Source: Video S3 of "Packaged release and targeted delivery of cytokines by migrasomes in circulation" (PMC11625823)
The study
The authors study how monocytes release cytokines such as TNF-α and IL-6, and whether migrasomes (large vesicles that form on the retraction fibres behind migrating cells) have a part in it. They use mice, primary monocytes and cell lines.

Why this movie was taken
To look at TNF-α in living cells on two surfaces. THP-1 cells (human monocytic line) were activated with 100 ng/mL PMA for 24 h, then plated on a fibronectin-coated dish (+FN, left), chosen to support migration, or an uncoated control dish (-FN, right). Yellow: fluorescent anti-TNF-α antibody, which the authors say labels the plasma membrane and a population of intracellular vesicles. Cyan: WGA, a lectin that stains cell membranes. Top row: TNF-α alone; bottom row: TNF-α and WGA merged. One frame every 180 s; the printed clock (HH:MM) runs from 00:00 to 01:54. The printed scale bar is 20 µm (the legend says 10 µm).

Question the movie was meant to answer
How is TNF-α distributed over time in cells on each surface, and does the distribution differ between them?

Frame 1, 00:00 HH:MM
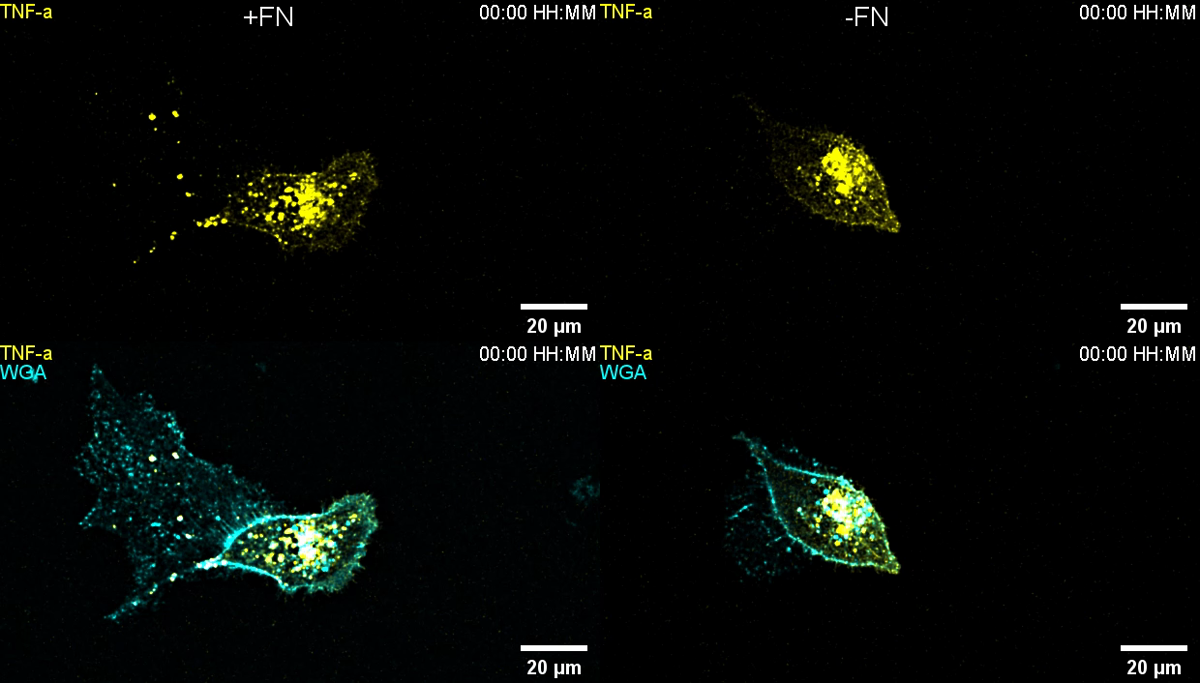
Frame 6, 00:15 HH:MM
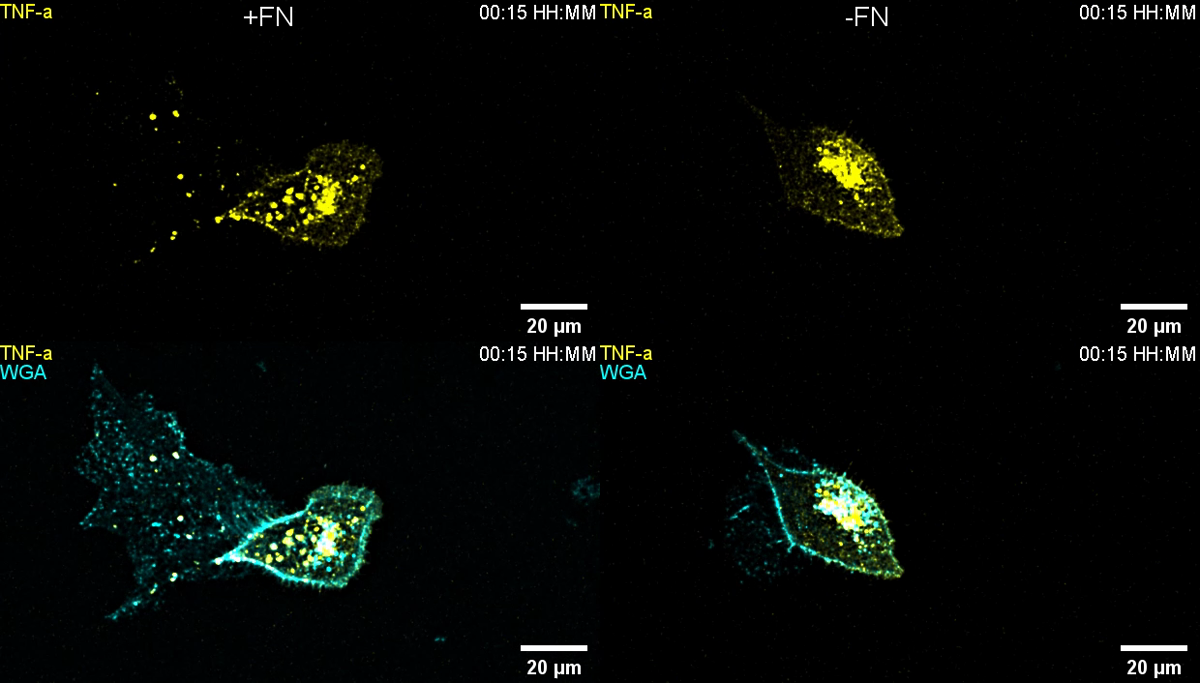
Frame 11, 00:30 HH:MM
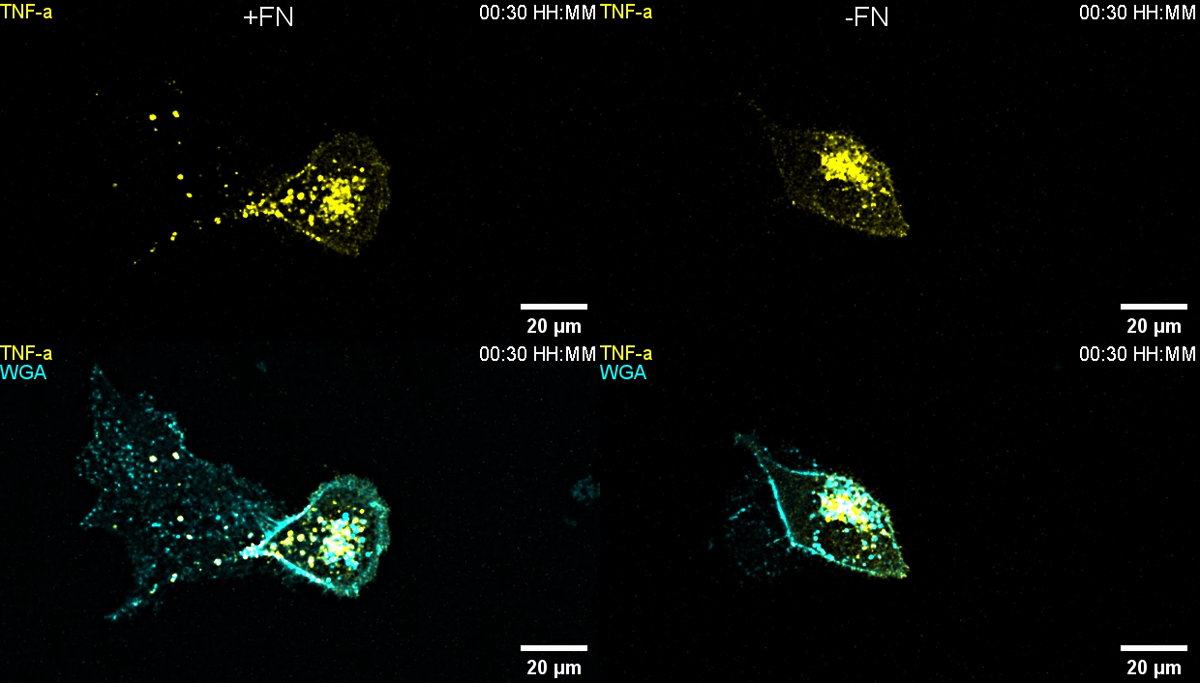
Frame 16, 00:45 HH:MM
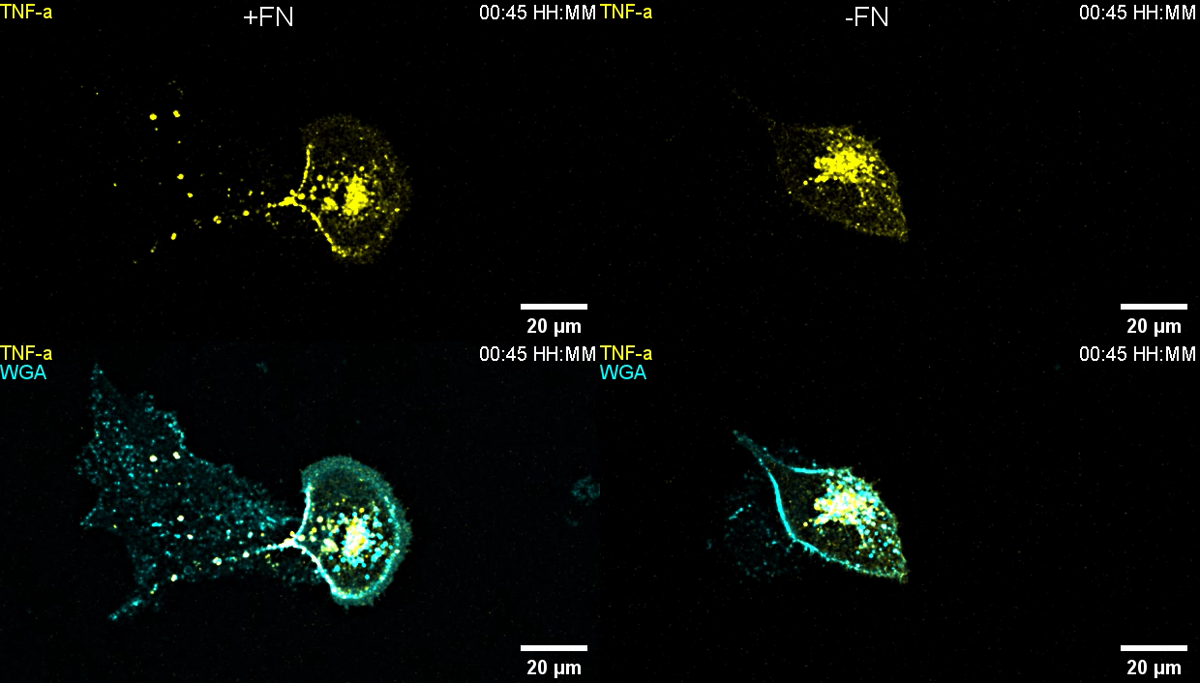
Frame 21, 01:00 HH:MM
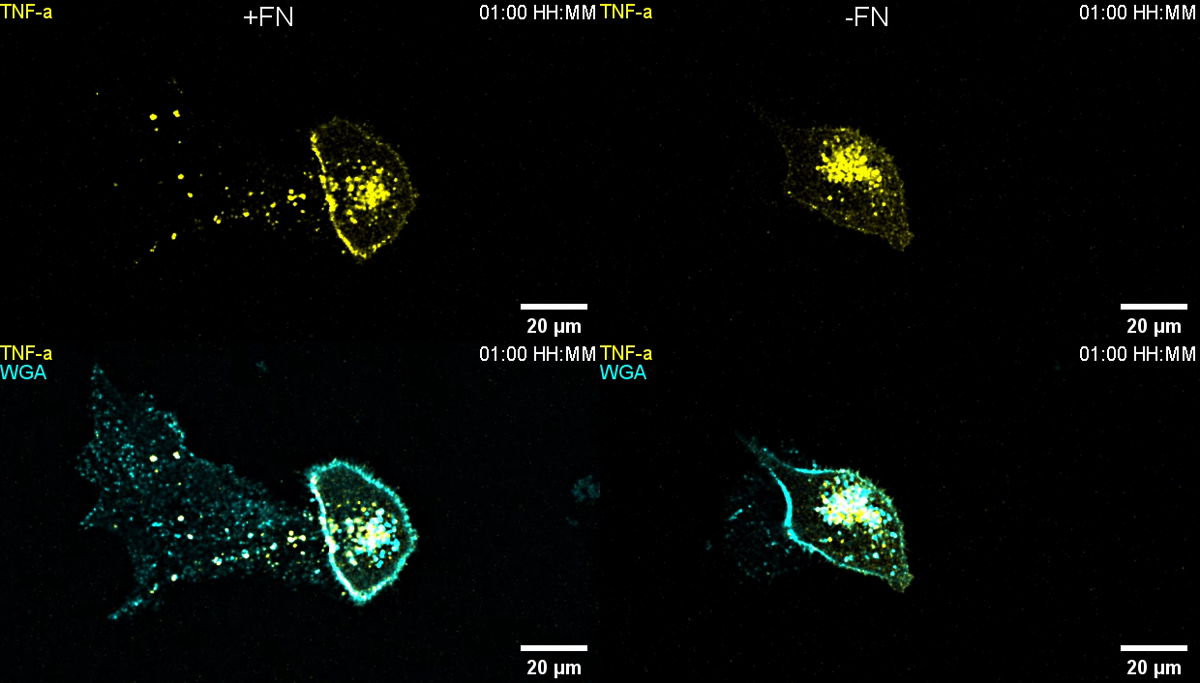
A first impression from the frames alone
The same kind of rear edge switches from WGA-rich/TNF-α-poor to WGA-rich/TNF-α-rich when the cell starts to translocate, and TNF-α then stays at the rear. Seen: from 00:00 to about 00:27 one concave rear flank of the fibronectin cell is strongly WGA-stained with little TNF-α, much like the concave edge of the non-migrating cell throughout. TNF-α lines the opposite tail flank by about 00:30, both flanks by about 00:42-00:45, and the whole straightened rear after tail release at about 00:57. The lamella stays dim. Inference: because a bright, concave WGA edge exists before the enrichment, membrane folding or edge geometry alone explains it poorly. Surface TNF-α may be swept back or retained by cortical/membrane flow once locomotion starts, or vesicles may fuse locally at the rear. This would be a polarized surface pool of a cytokine precursor, separate from the vesicle trail. Crosslinking by a bivalent antibody (capping) is a serious alternative.

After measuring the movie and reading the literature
TNF-α antibody label builds up at cell's rear
In the one crawling cell filmed, one of its two rear edges gained about four times more TNF-α antibody label within about 18 minutes while its membrane stain did not thicken, but it is untested why, or whether the label there is TNF-α.

The contrast the first reader saw holds on one of two rear flanks in the single migrating cell; its cause is untested, and so is the identity of the label. On the upper flank the TNF-α antibody ridge rose from 51 to 213 between frames 10 and 16, about 18 minutes. WGA is clipped, so I used its width: 3.3, 3.2 and 2.7 pixels as label went 58, 100 and 211. At equal, unsaturated WGA, this flank began below the front rim (36 against 54) and ended above it (92 against 38). The concave edge of the one cell without fibronectin gained WGA and almost no label. Geometry alone therefore fits the onset on this flank poorly.

The lower flank does not repeat it cleanly. Label rises earlier, WGA widens with it from 2.6 to 4.8 pixels, and the matched-WGA value falls back in some frames. The early flanks already carry several times the label of the control edge. Nor does locomotion start at the switch: the body moved about 8 µm in the ten frames before and about 8.5 µm after. The front spreading and faster tail shortening are what change.

Several mechanisms remain open. A surface pool swept to or kept at the rear is my narrow favourite, about 30% as true TNF-α polarity. Antibody capping is as likely. The antibody-free check is tagged TNF-α in S4. Frame 9 has a rear ridge with flat WGA, but across all 26 frames the rear rim beat the front rim in only 7, so there is no sustained line. That test is insensitive, yet it went against the claim. A further doubt comes from Methods: the conjugated TNF-α antibodies I found listed are anti-mouse, whereas THP-1 cells are human. A different reagent may have been used without being listed, but I found no specificity control, so Fc-receptor or other off-target binding cannot be excluded. Vesicle fusion at the rear would be missed at three-minute intervals.

The paper draws the line in Fig. 2a, apparently from frame 19 on, and describes vesicles moving rearward. Rear capping of leukocyte surface proteins is known, for example PSGL-1 with flotillins. What is left as new is the timed, WGA-matched gain on one flank of one cell. Fab or tagged TNF-α beside a neutral membrane protein, with Fc block, in many THP-1 cells would decide.

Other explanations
(1) Antibody capping of the labelled surface protein: about 30%. For: presumably bivalent live antibody, cap-like rear; antibody-induced CD43 redistribution to uropods is published (title cited within). Against: the S4 frame 9 ridge has no antibody, but that is one frame in another, overexpressing cell type.
(2) Label is not TNF-α, for example antibody held by Fc receptors or taken up non-specifically: about 15%. For: the only fluorophore-conjugated anti-TNF-α antibodies returned from the reagent list are anti-MOUSE (BioLegend 506313, 506104, 506314), while THP-1 is human. I found no specificity control for this staining. Against: a human-reactive conjugate may simply be unlisted; cross-reactivity was not checked; the other movies do show tagged TNF in trails.
(3) Vesicle fusion at the rear: about 15%. For: edge share of label rises 0.12 to 0.20 to 0.26 at similar total; authors propose rearward carriers. Against: continuous line without visible bursts, though 3 min frames would miss them.
(4) Geometry (fold or thickening): about 10% as the sole cause. For: the lower flank and later upper flank widen in WGA with TNF. Against: upper flank at f10-16, and the -FN edge.
(5) Gain, focus or bleaching: below 5%; diffuse and front-rim signal in the same cell do not jump. The fixed-spot check (246-251) is too near saturation to count.

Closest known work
Nearest for the protein: PMC11625823 (source, opened): same movie, same rear polarity, line pictured but described as vesicles. Left as new: label gain on a pre-existing WGA-rich flank, timed and WGA-matched, in one cell. Nearest for the kind: PMC2671458 (opened, passages): flotillins and PSGL-1 move into caps and the neutrophil uropod after stimulation, actin dependent; different protein and cell. PMC11291916 (opened, passages): carriers go to the rear and fuse at migrasomes; no rear surface TNF line in the passages read. PMC11977381 (opened, passages): commentary repeating the vesicle account. Not opened, abstracts only: PMC3619129 (PSGL-1 uropod recruitment), PMC5636814 (membrane flow), PMC3770602 (a receptor not swept rearward). Seven searches found no timed rear build-up of surface TNF-α.

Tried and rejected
Raw TNF/WGA ratio (WGA clips). Automatic masks for the +FN cell (merge with trail), so paths rest on hand-placed points. Mass balance (clipped). First S4 trace (cut through vesicles). S4 rim test: rear rim exceeded front rim in 7 of 26 control frames; rear rim/inner above 1 in only 2 of 26 (frames 9 and 14), exceeding WGA in frame 9 only (1.02 against 0.79); GLPG0187 rear never above 1 (maximum 0.96). It detects frame 9 only weakly, so it is insensitive, but it does not support a sustained line. My first draft leaned too much on S4 frame 9 and has been lowered.

